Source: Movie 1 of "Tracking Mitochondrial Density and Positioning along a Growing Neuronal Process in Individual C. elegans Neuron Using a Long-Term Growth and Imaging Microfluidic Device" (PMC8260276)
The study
The authors image GFP-labelled mitochondria in touch receptor neurons of living C. elegans, held in a microfluidic device or with the anaesthetic levamisole, to study how mitochondria move and are positioned along the neuronal process.

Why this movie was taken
It belongs to the photobleaching experiments on stationary mitochondria. Strain jsIs609 (mec-7p::MLS::GFP) carries GFP in the mitochondrial matrix of the six touch receptor neurons; faint GFP also shows the process. Single greyscale panel; the yellow arrow marks the stationary mitochondrion that is bleached with a 405 nm laser. In these experiments part of the posterior lateral (PLM) process, about 60 µm, was filmed by spinning disk (60× oil objective) at 3 or 4 frames per second, with at least 100 frames before bleaching. Analysed animals were L4. The immobilisation used here, the exact frame rate, the scale and the side of the cell body are not stated for this file.

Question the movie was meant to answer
After one stationary mitochondrion is bleached, what do moving mitochondria do at its position, and does the signal there change?

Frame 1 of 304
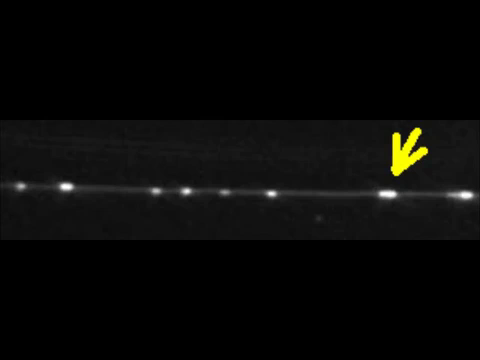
A touch receptor neuron, probably PLM, distributes its mitochondria along a long, thin process that senses gentle touch. Here about eight matrix-GFP-labelled mitochondria sit in single file and unevenly spaced, strung along the faint GFP of the process itself. The target is one of the brightest and is elongated along the process; four smaller, mostly dimmer ones lie between it and the next large mitochondrion. The neighbour on its other side has a dim extension pointing toward the target, which could be a tapering end or a second, smaller mitochondrion beside it.

From other work, kinesin-1 carries mitochondria away from the cell body along microtubules and dynein carries them back, while most axonal mitochondria stay docked, supplying ATP and buffering calcium locally. One frame cannot separate docked from moving ones.

The target still holds its matrix GFP, so this is the pre-bleach state. Bleaching will remove that fluorescence without necessarily removing the organelle, making a dark but occupied site. The matrix is sealed by membranes, so quick recovery there would need labelled matrix to arrive by fusion, or a labelled mitochondrion to stop alongside. A traveller that merely passes should brighten the site only briefly. New GFP import would probably be too slow to matter.

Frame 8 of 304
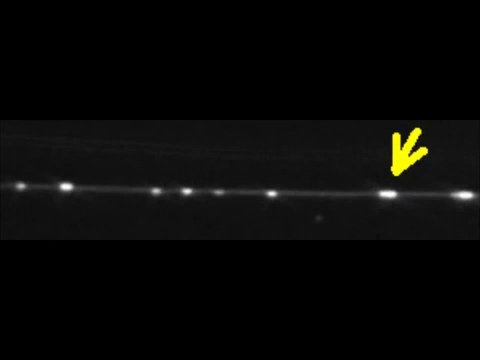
The neuron already has traffic in both directions, while most of its mitochondria, including the target, hold position. The dimmest mitochondrion in the group of four barely moves at first, then travels away from the target toward its next neighbour in the row. On the far side of the target, the dim extension draws away from the target into the large neighbour, which becomes a fuller, brighter body. This favours a small, separate mitochondrion travelling onto a docked one, although a retracting tail of a single organelle would look similar.

Opposite movements while the other mitochondria stay fixed argue against the worm drifting or stretching, and fit kinesin-1 and dynein each carrying cargo. Which motor moves which is unknown, because the cell body's side is not given. The merged signal could be fusion or simply two mitochondria too close to resolve; separation later would argue for overlap, though not exclude brief fusion. The target remains unbleached.

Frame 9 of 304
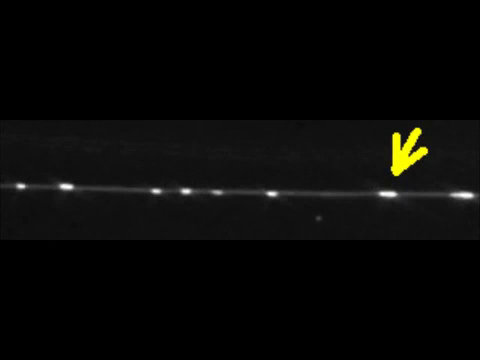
The neuron keeps the target docked and still filled with matrix GFP, so this is still the pre-bleach baseline. Over what is probably a third of a second or less, most of its mitochondria hold position. They all look thinner and crisper together, which points to a slight focus shift rather than any change in mitochondrial shape.

The dimmest member of the group of four may have moved slightly further from the target toward its next neighbour. That would continue its earlier run, but one step this small cannot establish it.

The large neighbour on the target's other side looks a little longer and more evenly bright toward the target. If this persists, it would suggest two mitochondria lying end to end or overlapping, rather than one fused body. With sharper focus alone able to reveal a dim end, fusion and overlap both remain open.

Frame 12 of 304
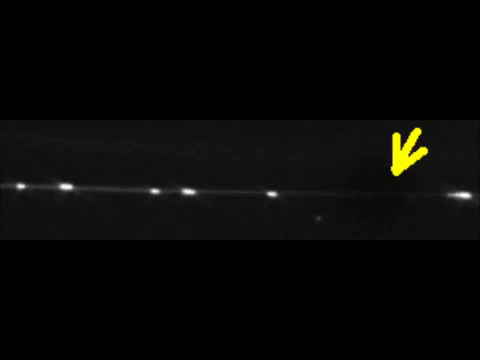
The bleach has emptied the target mitochondrion of fluorescent matrix GFP: it stays bright and docked through frame 11, then vanishes in frame 12. The organelle is probably still there but dark, although fluorescence loss alone cannot show whether it is intact. The mitochondria on either side remain bright, so they probably do not share a continuous matrix with it.

The process's faint GFP also fades over a long stretch around the target. Freely diffusing GFP probably passed through the laser and mixed outward, while sealed matrices kept theirs. Stray laser light may contribute, since the surrounding background darkens too.

The dimmest member of the group of four creeps slightly farther from the target until frame 11, then is gone as its neighbour lengthens on the side facing it, probably because it has joined or overlapped it. If the field spans about 60 µm, that is roughly 3 µm, too far for one ordinary frame, so recording probably paused for bleaching.

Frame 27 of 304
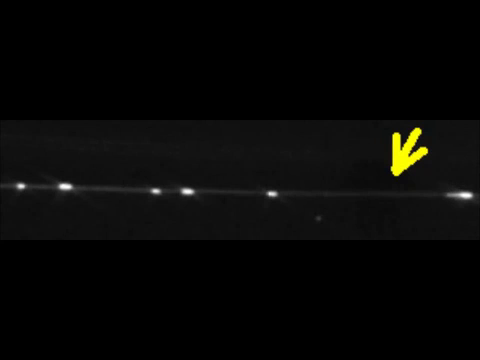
The neuron refills the bleached stretch of its process with soluble GFP, while the target mitochondrion stays dark. The process is barely traceable around the target at first, then brightens gradually into a faint, nearly continuous line past the arrow, reaching a little over a third of its pre-bleach signal in 15 frames, about 4 to 5 s at the stated rates. Over the same frames the less bleached process beyond the former group of four loses signal, as expected if GFP diffuses from there into the depleted stretch. This supports the earlier idea of a freely diffusing pool. If the field spans about 60 µm, the faded stretch is at least 30 µm long, so a partial refill in seconds is plausible for cytosolic GFP. The continuous line suggests the process was not severed.

No compact matrix signal returns at the target, so neither fusion with a labelled mitochondrion nor an arrival is visible yet. The other mitochondria hold position, consistent with docking. The large neighbour keeps a thin, dim end toward the target, which could be its own taper or an overlapping mitochondrion; nothing separates from it.

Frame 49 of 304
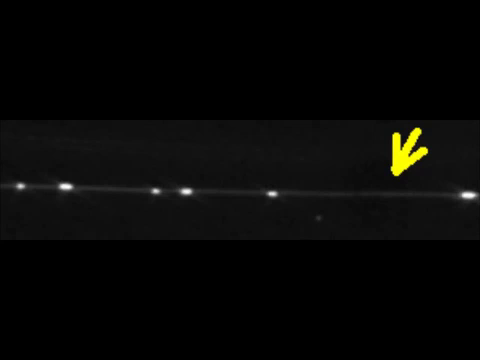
The large neighbour on the target's far side now loses its thin, dim end, most likely because a small mitochondrion has left its resting place and is being carried away from the target along or past the docked body. The end stays put until about frame 38, then shortens over the next 11 frames until the neighbour is compact. By then its bright body reaches slightly farther from the target, with faint signal on that far side, which favours overlap and passage over a retracting taper. If the field spans about 60 µm, the end moved roughly 1.7 µm in about 3 s, or 0.5 µm/s, a speed expected of motor-driven transport. Retraction or fusion with the docked mitochondrion remains possible, since no separate body has emerged.

The target stays dark as the process's faint GFP continues past it, so soluble GFP does not restore matrix signal here. The other mitochondria remain docked, and none has reached the bleached site.

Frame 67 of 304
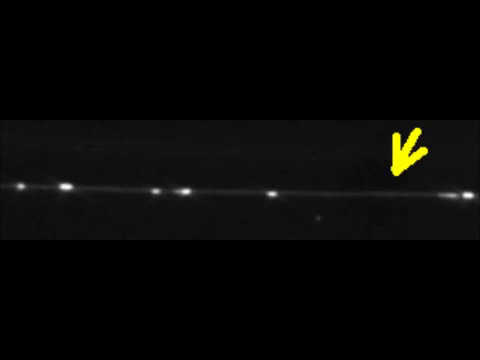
The neuron is now sending a labelled mitochondrion from the large neighbour toward the bleached site. A dim end appears on the neighbour's target side by frame 52 and lengthens. A gap opens by frame 64 and widens by frame 67, as the elongated mitochondrion moves clear of the compact, docked one. Its leading end advances about 1.7 µm in 15 frames (if the field spans about 60 µm), roughly 0.4 µm/s, consistent with motor-driven transport. The docked body shortens as it leaves, which favours overlap, though brief fusion followed by fission remains possible. The last note suggested onward passage away from the target; a reversal now looks likelier, unless a second mitochondrion entered from outside the field.

Within the former group of four, the mitochondrion the dimmest member joined grows a faint extension on its far side, so that traveller is probably continuing past it. The target stays dark, with nothing having reached it.

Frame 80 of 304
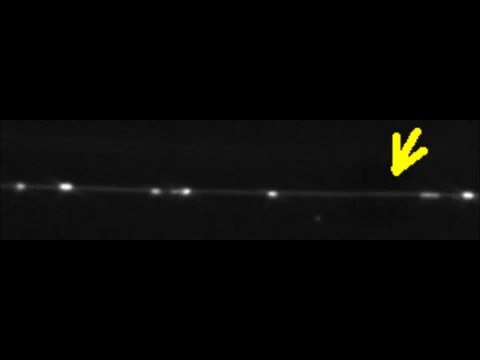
The neuron carries the labelled mitochondrion clear of its docked neighbour and onward toward the bleached site. The traveller keeps its length while advancing about 2.3 µm in 13 frames (if the field spans about 60 µm), roughly 0.5 to 0.7 µm/s, with its largest step around frames 71 to 73. Translation at constant length confirms a separate organelle under motor-driven transport, rather than a stretching tip. The uneven pace could reflect brief motor pauses. The docked mitochondrion stays compact and bright, so separation costs it no obvious matrix GFP, which favours overlap, though earlier brief fusion is not excluded.

In the former group of four, the dim extension reaches slightly further from the target as the bright body beside it becomes more compact. The dim mitochondrion is probably creeping past a docked one, much more slowly than the other traveller.

The traveller is still about 3 µm short of the target, which remains dark, so passage, stopping or fusion there is untested.

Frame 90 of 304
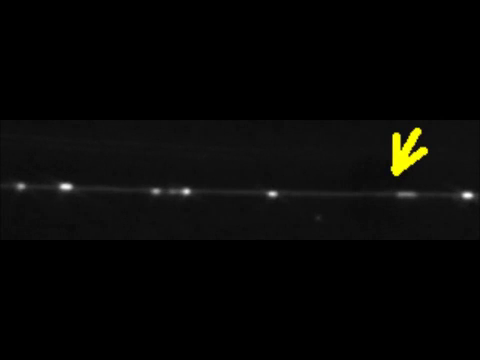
The neuron has now carried the labelled mitochondrion to the bleached site: its leading end lies at about the arrow's position, so it has probably begun to overlap the dark, docked target. It covers about 3 µm in 10 frames (if the field spans about 60 µm), roughly 0.9 to 1.2 µm/s. That is faster than on the previous stretch and picks up after about frame 83, as expected if its motors now run with fewer pauses. Its length holds, and the docked mitochondrion it left is unchanged.

The traveller shows no obvious slowing on arrival, and no matrix signal spreads ahead of its leading end into the target. Nothing yet indicates fusion or capture, but contact is too recent to exclude either. Whether GFP stays behind once it moves on will be the real test.

In the former group of four, the dim mitochondrion separates slightly further from its docked neighbour, supporting slow passage.

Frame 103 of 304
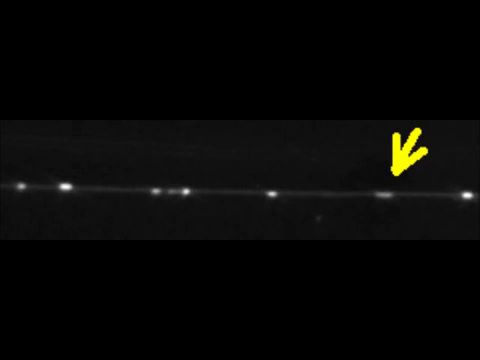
The labelled mitochondrion now lies along the bleached target rather than beyond it. Its leading end has just passed the target's far edge, while its body still covers about three quarters of the length the target occupied before bleaching. It keeps its brightness and nearly its length, and the part of the target it has already uncovered shows only the faint GFP of the process. So far the two matrices have not measurably mixed, which suggests that two mitochondria can overlap in this thin process without sharing contents, although a very small exchange could go undetected.

The traveller covers about 2.8 µm in 13 frames (if the field spans about 60 µm), roughly 0.65 to 0.85 µm/s. It is slower than on its approach, with uneven steps but no lasting stop. The dark organelle may hinder it slightly, but ordinary variation in motor-driven movement would look the same.

The other mitochondria stay docked, and the dim one in the former group of four has stalled.

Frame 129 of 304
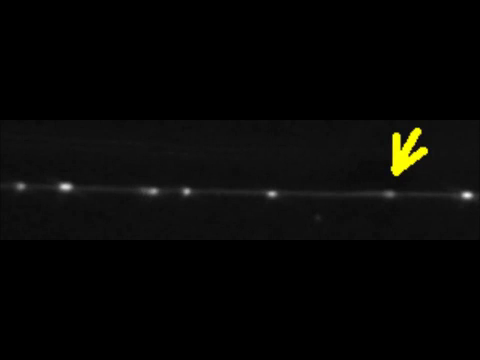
The traveller very probably fuses with the bleached mitochondrion, because its matrix GFP spreads backward into the dark target within about one frame. Through frame 107 the labelled body is compact, with its trailing end still inside the target's former outline. At frame 108 the signal jumps about 0.8 µm against the direction of travel (if the field spans about 60 µm), to the edge where the target ended before bleaching, while the leading part dims. The total signal barely changes, and by frame 109 the brighter part matches the target's former length.

A fixed amount of GFP redistributing into that outline is what matrix mixing predicts. A recoiling traveller would have to match the outline by chance. In fly axons, bleached stationary mitochondria also recover abruptly as others pass, and this was read as fusion (PMC4705540). By frame 129 the bright part has shortened toward the arrow side, as a faint tubule reaches out in the direction of travel.

In the former group of four, the dim mitochondrion rests until about frame 118, then runs onto the next docked mitochondrion by frame 125. Faint signal emerges beyond it by frame 129, probably the same organelle passing through, at roughly 1 µm/s.

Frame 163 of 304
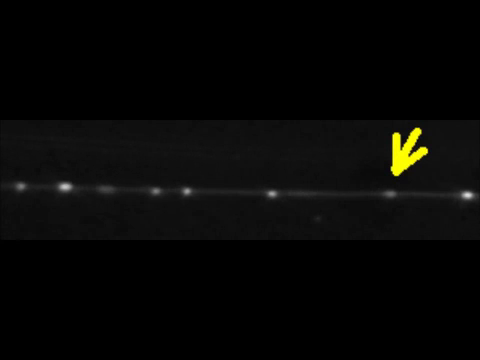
The fused mitochondrion divides: the faint tubule detaches from the bleached site by about frame 133 and is carried off toward the next docked mitochondrion. It covers about 5 to 6 µm in 28 frames (if the field spans about 60 µm), roughly 0.6 to 0.8 µm/s, consistent with motor-driven transport.

About two thirds of the GFP the traveller brought stays at the target and a bit under a third leaves, so fusion, sharing and fission account for it with little lost. The spot at the target has stayed put for about 55 frames, so a simple pause of the whole traveller no longer fits. It is now shorter than the target was, as expected if part of the joint matrix was drawn away with the tubule. The departing mitochondrion is much dimmer and somewhat longer than the one that arrived, so this encounter changed both the moving and the docked organelle.

In the former group of four, the other dim mitochondrion emerges fully beyond its docked neighbour, confirming passage, and travels toward the next large one at about 0.5 µm/s. The docked neighbour stays compact and in place.

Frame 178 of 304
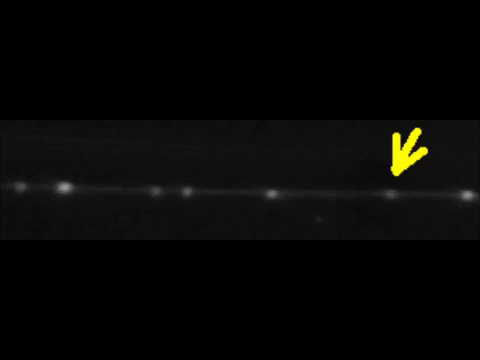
The neuron carries the dim traveller from the former group of four onto the next large, docked mitochondrion, its third encounter in this stretch of process. It hardly moves until about frame 165, then covers roughly 3.5 µm by frame 173 (if the field spans about 60 µm), or 1.3 to 1.8 µm/s. That is its fastest run so far, fitting motor-driven transport with pauses. It becomes indistinguishable from the docked body by about frame 175. Nothing clearly emerges on the far side, so overlap, a stop or fusion all remain open.

The target site keeps its compact matrix GFP in place. Its dimming at frame 178 accompanies broadening and dimming of all the mitochondria, so it reflects lost focus rather than GFP loss. Its persistence is what a docked organelle should show if it acquired GFP by fusion.

The faint body that left the target slows beside the next docked mitochondrion, and becomes too faint to follow by frame 178.

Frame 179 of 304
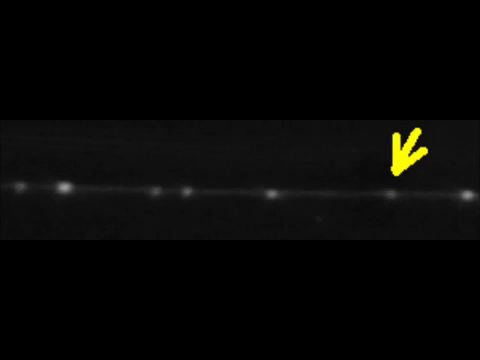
The neuron shows no resolvable transport over this single frame, about a quarter to a third of a second. At the speeds measured earlier, a moving mitochondrion would cover only a few tenths of a micrometre, so the stillness says little about whether the travellers have stopped. The docked mitochondria hold position, and nothing clearly emerges beyond the large one that the dim traveller joined.

The target site keeps its matrix GFP as a compact, stationary spot, still dim because the whole process remains in softer focus. Its persistence still fits GFP shared by fusion better than a labelled fragment docked beside the dark organelle.

The faint body that left the target cannot be distinguished from the process beside the next docked mitochondrion. With its loss coinciding with poorer focus, it may be hidden there or blurred, and fusion cannot be inferred.

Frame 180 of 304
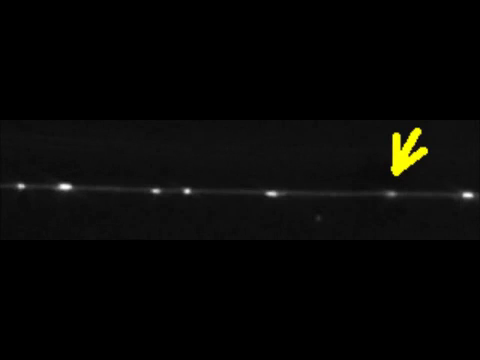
The neuron's docked mitochondria stay in place over this single frame, and their simultaneous sharpening and brightening mark restored focus, not a gain of matrix GFP. This confirms that the dimming around frame 178 was optical.

The bleached site keeps its matrix GFP. The spot there looks dimmer than the other docked mitochondria, but it has not yet sharpened as fully as they have, so its brightness cannot be compared fairly with theirs. What is secure is that labelled matrix is still held at the site.

The next docked mitochondrion in the travel direction now shows a faint extension on its target side. This is probably the dim body that left the target, resting against it, so its earlier disappearance need not mean fusion. Beyond the large mitochondrion that the other traveller joined, no separate body has emerged, so overlap, stopping and fusion remain open there.

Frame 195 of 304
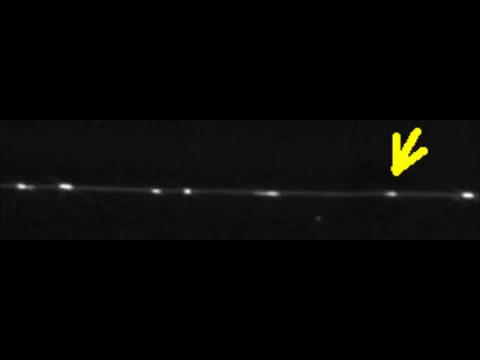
Two dim mitochondria are carried past docked ones, both moving away from the target, which answers questions left open earlier. The traveller from the former group of four emerges on the far side of the large mitochondrion around frame 185, clears it, and reaches the last mitochondrion in the row by frame 193. Between frames 187 and 192 it moves about 1.4 to 1.9 µm/s (if the field spans about 60 µm), then slows on contact. The large docked body becomes slimmer but stays in place, so overlap and passage explain their apparent merger best, though brief fusion is not excluded.

At the docked mitochondrion next to the target, the dim extension shifts from the target side to the far side by frame 190. The body that left the target is therefore probably slipping past it.

The bleached site keeps its stationary matrix GFP, now in sharp focus and nearly as bright at its centre as several docked neighbours, though shorter than the target was. In total it holds no more than about a third of the target's pre-bleach signal, as expected if it was refilled only by one traveller's share.

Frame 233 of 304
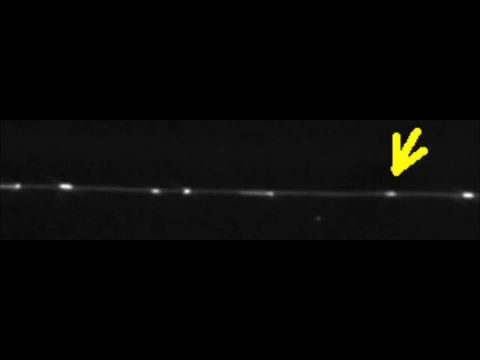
Two docked mitochondria now appear to be drawn out into thin, dim tubules running away from the target, so the transport seen here may no longer be simple passage. At the last mitochondrion in the row, the traveller overlaps the docked body by frame 201, and a dim extension emerges beyond it by 208 and reaches the field edge by 214. The docked body shrinks and dims, then stays joined to this tail. Its large neighbour keeps its brightness, which argues against focus loss or imaging bleaching.

At the docked mitochondrion next to the target, the tail lengthens mostly by frame 208 and creeps afterward as the body dims, so the last note's "slipping past" looks less secure. Motors may be pulling matrix out of docked bodies after fusion, with tethers resisting. Thin mitochondria overlapping end to end remain possible, though overlap alone poorly explains the dimming.

The bleached site keeps its modest, stationary matrix GFP, and no new traveller reaches it.

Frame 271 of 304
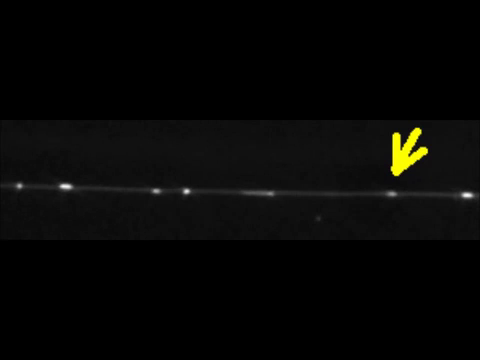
The neuron completes a separation at the last mitochondrion in the row: the thin, labelled tail detaches from the docked body by frame 239 and is carried out of the field, away from the target, by about frame 244. If the field spans about 60 µm, its trailing end moves about 1.5 µm in 4 to 5 frames, roughly 1 µm/s or a little more, fitting motor-driven transport. The docked remnant stays in place, small and rounded, with only about two thirds of the signal it held before the traveller joined it, while its large neighbour changes little. A traveller that only slid past could not take that GFP away, so matrix sharing followed by fission fits best. In other cells, pulling a thin tubule from a mitochondrion can drive this kind of fission (PMC10998583).

The mitochondrion next to the target keeps its tail, which neither detaches nor clearly lengthens. Its body keeps dimming toward the level of the tail but is still about twice as bright. The tail holds about twice the signal that the dim traveller brought, so the docked body has probably supplied matrix to it.

The bleached site still holds its stationary matrix GFP, with no new arrival, so the refilled organelle stays docked.

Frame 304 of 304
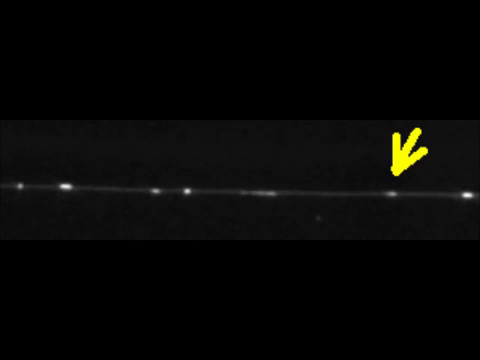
The neuron has become quiet in this stretch: over these 33 frames, about 8 to 11 s, no labelled mitochondrion arrives, leaves or passes, and the docked ones hold position. The bleached site keeps its compact matrix GFP, now retained for nearly 200 frames since the traveller's GFP entered the target. That is about 50 to 65 s, far too long for a brief pause. One encounter therefore left lasting matrix signal here while a dimmer body moved on. Fusion, sharing of GFP with the dark organelle and fission explain this well; a labelled fragment merely docked beside it is a weak alternative without a separate marker for the bleached mitochondrion.

The mitochondrion next to the target stays stretched, neither pulling apart nor rounding up, so whatever pulls on it is probably balanced by its tether. Its body goes on dimming slowly toward the level of the tail, as expected if matrix is shared along one tubule. A gap appears in the tail only in the very last frame, too late to tell whether it is thinning before fission or only a momentary change.

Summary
The touch receptor neuron keeps most mitochondria docked along its process while a few travel past or into them, presumably on microtubule motors. Frame-based times assume 3 to 4 frames per second and exclude a probable pause at the bleach; lengths assume a 60 µm field. The target stays bright until frame 11 and is dark at frame 12. The process's faint, soluble GFP recovers to a little over a third by frame 27 (4 to 5 s), but the target stays dark. A labelled mitochondrion leaves the far-side neighbour by frame 67, reaches the target's near edge by frame 90 (20 to 26 s after bleaching) at roughly 0.4 to 1.2 µm/s, and overlaps it without measurable mixing through frame 107. At frame 108 its GFP spreads backward within about one frame to fill the target's former outline. A dimmer body detaches by about frame 133 and moves on, leaving about two thirds of the GFP behind. Another small mitochondrion passes several docked ones between frames 103 and 193. Later, two docked mitochondria are drawn into tails; one tail detaches by frame 239 and leaves by about frame 244. The stretch is quiet by frame 304.

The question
One labelled traveller reaches the bleached site, overlaps it, and very probably fuses with the dark target. The site is dark from frame 12 until the traveller arrives, and the lasting change comes abruptly at frame 108: the signal jumps about 0.8 µm against the travel direction to the target's old edge, the bright part matches the target's old length by frame 109, and the total stays nearly constant. A dimmer body then leaves, and stationary matrix GFP persists through frame 304, at no more than about a third of the pre-bleach signal and over a shorter length. In fly axons, bleached stationary mitochondria also recover abruptly as others pass, and this was read as fusion (PMC4705540). By contrast, in Movie 2 of this paper a traveller crosses a bleached site and the signal there returns to its earlier level. This is one event, and without a separate marker for the bleached mitochondrion a recoiling, dividing traveller that matched the outline by chance cannot be fully excluded.

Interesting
1. The traveller lies along the target for about 15 frames (4 to 5 s) before its GFP mixes, so contact alone does not cause fusion. Fairly sure for this event. A second-colour outer membrane marker, and fusion mutants (*fzo-1*, *eat-3*), would show what triggers it.

2. Docked mitochondria lose matrix GFP to travellers (frames 195 to 304). At the last one, the remnant keeps only about two thirds of the signal it had before the encounter; next to the target, the tail holds about twice what the traveller brought while the body falls to about half. Matrix sharing is fairly well supported. That motors pull against a tether is a guess, although pulling can drive such tail fission in other cells (PMC10998583). Test with photoactivated matrix GFP and *drp-1* mutants.

3. A small mitochondrion slides in and out beside the far-side neighbour and turns around near frame 49 before heading for the target. The smooth turn favours one organelle reversing direction; moderate confidence. Photoconverting single mitochondria, with the cell body's side known, would tell. The immobilisation also matters, since anaesthetised animals in this study had more crossings, pauses and fissions than animals held in the device (PMC8422848).

